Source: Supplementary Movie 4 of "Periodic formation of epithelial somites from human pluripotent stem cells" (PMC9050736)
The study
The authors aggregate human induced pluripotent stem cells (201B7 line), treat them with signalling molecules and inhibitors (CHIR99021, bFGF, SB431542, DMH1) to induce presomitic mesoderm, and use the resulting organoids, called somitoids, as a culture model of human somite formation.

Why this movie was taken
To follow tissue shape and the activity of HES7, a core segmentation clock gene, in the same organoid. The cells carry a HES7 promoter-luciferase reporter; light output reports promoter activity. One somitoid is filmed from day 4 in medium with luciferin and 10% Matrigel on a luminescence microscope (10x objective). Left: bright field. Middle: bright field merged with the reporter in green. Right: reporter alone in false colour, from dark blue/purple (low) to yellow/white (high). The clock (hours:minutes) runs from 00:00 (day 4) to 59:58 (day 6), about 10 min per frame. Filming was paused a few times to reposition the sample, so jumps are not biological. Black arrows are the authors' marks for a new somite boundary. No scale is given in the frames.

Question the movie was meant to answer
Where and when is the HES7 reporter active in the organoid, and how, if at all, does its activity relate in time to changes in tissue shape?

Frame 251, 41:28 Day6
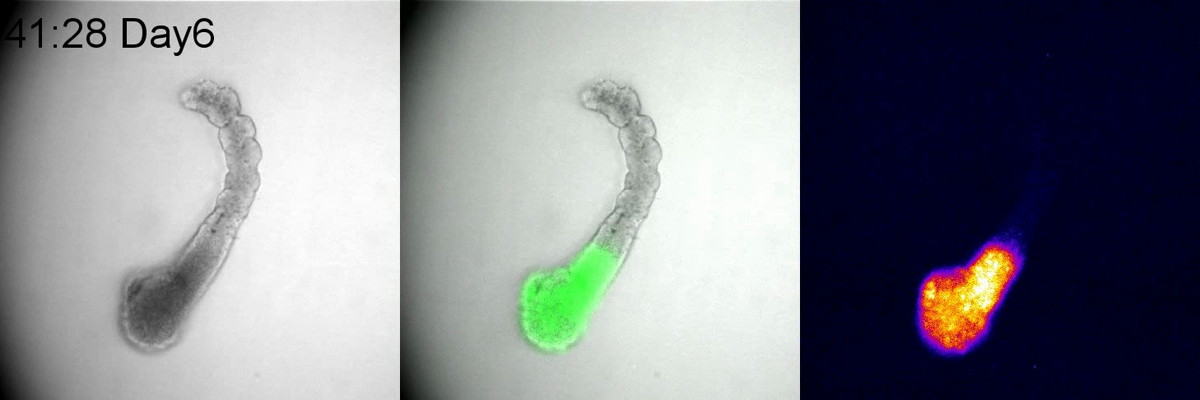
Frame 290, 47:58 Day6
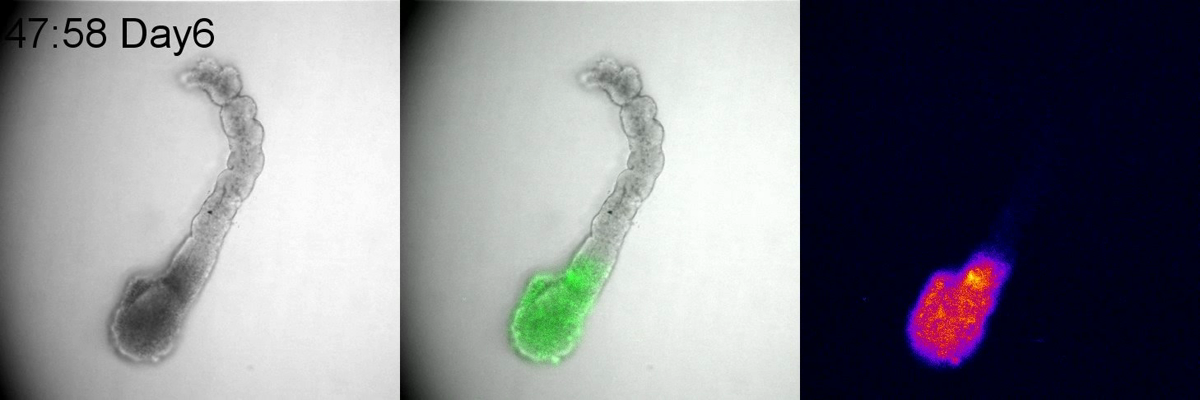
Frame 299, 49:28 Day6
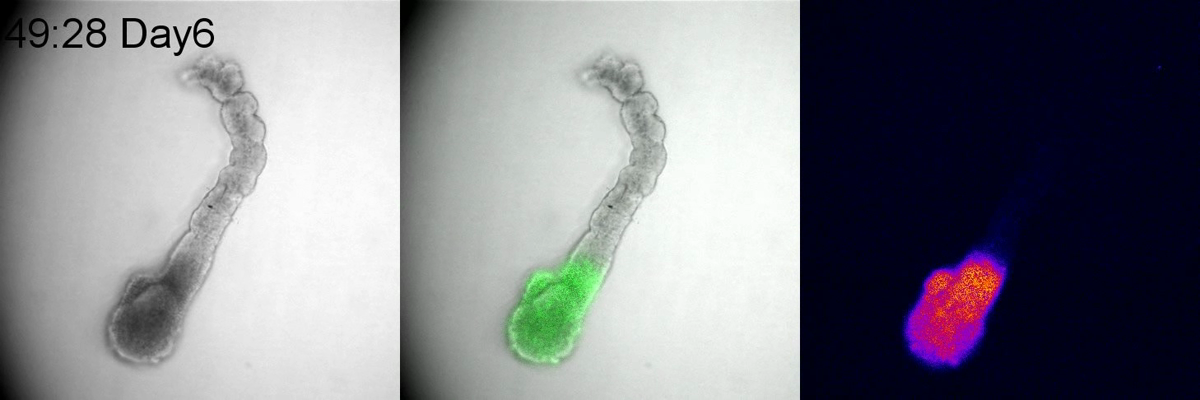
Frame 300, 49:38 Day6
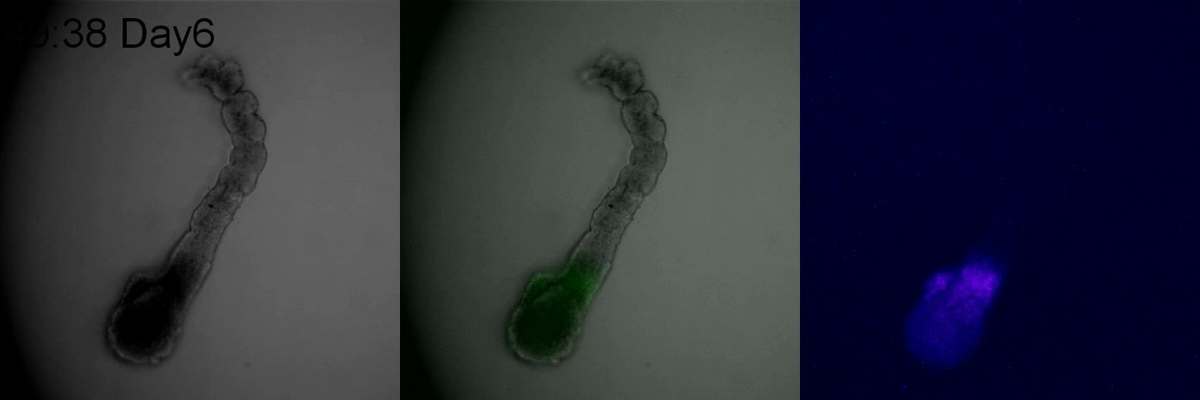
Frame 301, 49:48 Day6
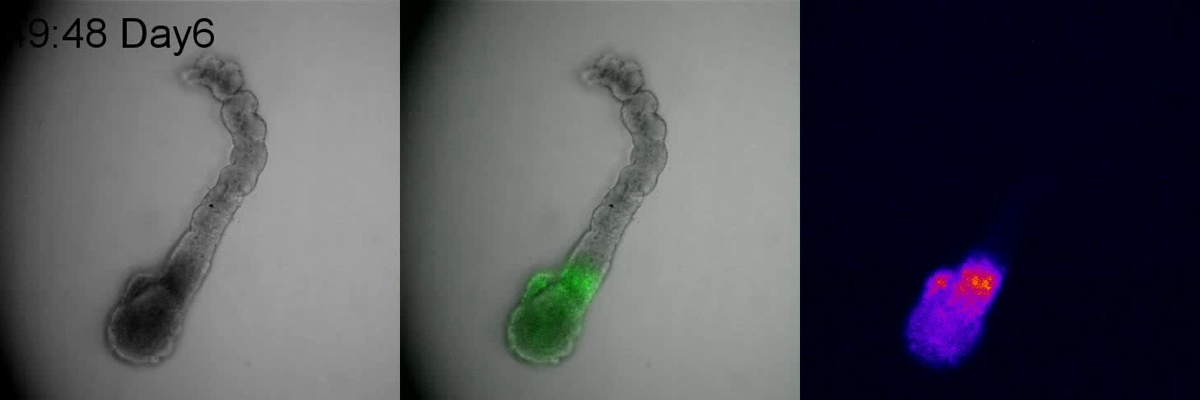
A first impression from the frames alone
HES7 rhythm collapses in the posterior mass while the neck keeps cycling. Seen: the pole brightens and dims clearly through about frame 279, but from frame 303 most of it stays low and nearly steady while the tissue behind the front still pulses (frames 331, 341, 362). Inference: loss of synchrony alone should leave a middling average, yet the mean also falls. That suggests lower HES7 expression, damping, or a fate change away from presomitic mesoderm. It would mean segmentation can continue for at least two more boundaries without an oscillating posterior reservoir.

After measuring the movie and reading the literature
Posterior clock fades while somites keep forming
In the one human somite organoid filmed, the ~5 h HES7 rhythm fades step by step in the rounded back end and comes to lag the front, while the tissue just behind the newest somite keeps cycling strongly and two more boundaries are marked.

Three tests this claim needs could not be run: single-cell HES7 imaging, a constitutive luciferase control, and marker staining of the filmed organoid. Only one organoid was available, so cause and generality stay open.

What is seen is clear. In embryos the clock sweeps from the tail toward the forming somites, and on day 4 this organoid does the same: reporter troughs reach the back about 1.2 h before the front zone, in line with the authors' Fig. 3d. Later, the swing of each cycle relative to its mean falls in the rounded mass from 0.55 to 0.20 over four cycles, while in the cap behind the newest somite it stays at 0.7-0.9. The weak zone matches a body that becomes outlined in bright field. Gain, substrate or optical scaling would lower mean and swing together and cannot produce this.

The first reader needs two corrections. The loss is gradual and begins in the published traces before 40 h. And the mass does not go steady: a small rhythm remains and lags the front in 4 of 4 troughs and 3 of 3 peaks after 43 h. A simulated zero-lag rhythm with the same fading did not reproduce that. The paper says only that waves became less visible.

Some measurements cut against a simple story. The mean falls nearly as much in the front zone as in the mass in the last two cycles, so the reader's argument that a falling mean excludes lost synchrony is weak. The edge of the mass is as weak as its core, so I did not resolve the cycling sheath that the paper's scheme suggests. Cell-sized desynchrony averaged through depth would be hidden.

The paper's own data favour a change of tissue type. On day 6 SOX2 marks a compact posterior ball and HES7 is brightest in the neck; in day-7 single-cell data the progenitor cluster has less HES7 than presomitic mesoderm and little TBX6, MSGN1 or LFNG. I therefore favour progenitor-like tissue with weak clock drive at about 55%, and lost synchrony at 30%.

Two boundaries are marked after frame 303. They form from mesoderm already in front, so they show that segmentation does not need a strongly oscillating mass at that time, not that a posterior source is dispensable. Late chick tails likewise lose clock-gene expression caudally first (PMC2836991). New here is the live regional time course and the leader-to-follower shift, in one organoid. Regional day-6 traces from the other 13 recordings would settle whether it repeats.

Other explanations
1. Loss of synchrony between cells (30%, may coexist). For: injected cell-sized patches averaged over 10-30 layers would be invisible here; because the mean also falls in the front zone, the first reader's argument that a falling mean rules against it is weak; HES7 HCR looks patchy in the SOX2 ball of organoids without Matrigel (Fig. 4d; different condition). Against: patches of about 8 px or more in few layers are excluded (phase coherence 0.87-0.93).
2. Thick or oxygen-poor core, or local luciferin/ATP shortage (10%). For: dark, thick, no constitutive control. Against: optical or substrate scaling lowers mean and swing together and cannot cut swing/mean from 0.55 to 0.20; edge and core are alike. A stressed clock is not excluded.
3. Added steady glow or scattered cap light (5%). Glow alone would raise the mean, which falls; scatter has zero lag, but the mass lags. Mixing of the two with a falling signal is not fully excluded.
4. Display gain or dark frames. Gain step at 104/105 and glitch at 300-302 are real, but background is flat at about 3.2 from frame 280 to 362 and gain cannot change relative amplitude by position.
5. Cell death: not testable.

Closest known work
Nearest opened: PMC2836991 (keyword passages), late chick tail: Notch-component expression (c-Lfng) is lost first in caudal PSM and persists rostrally, where the last border forms. Same: posterior loss first, segmentation continues anteriorly. Differs: embryo, fixed tissue, end of axis.
PMC9050736 (source, opened): start of the fade and marker layout; not the regional day-6 trace.
PMC5869006 (keyword passages): mouse iPSM Hes7-luciferase; waves start at the focus centre and intensify near their end, with delayed periphery. Differs: centre leads, no fading reservoir in passages read.
PMC6078331 (keyword passages): NMP and clock context only.
PMC11643631 (abstract only): zebrafish PSM cells slow and arrest autonomously.
Left as new: the live, regional time course of the fade in a human organoid, and the posterior changing from leader to follower, in 1 organoid. Searches found no other human somite-organoid paper with clock imaging, so the comparison is incomplete.

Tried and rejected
Rejected as full explanations: gain steps, dark frames, background drift, cap glare, and fading/trend as a source of the lag (zero-lag simulation). Saturation affects early cap peaks, so trough times were used. Failed or adverse tests: the block test cannot see small desynchronised patches averaged in depth; core versus edge showed no cycling sheath; the mean fall is not clearly specific to the mass. The green panel derives from the same data and checks only the colour inversion. A 4.9 h trial period gave -4.1 h, the same lag wrapped by one period.

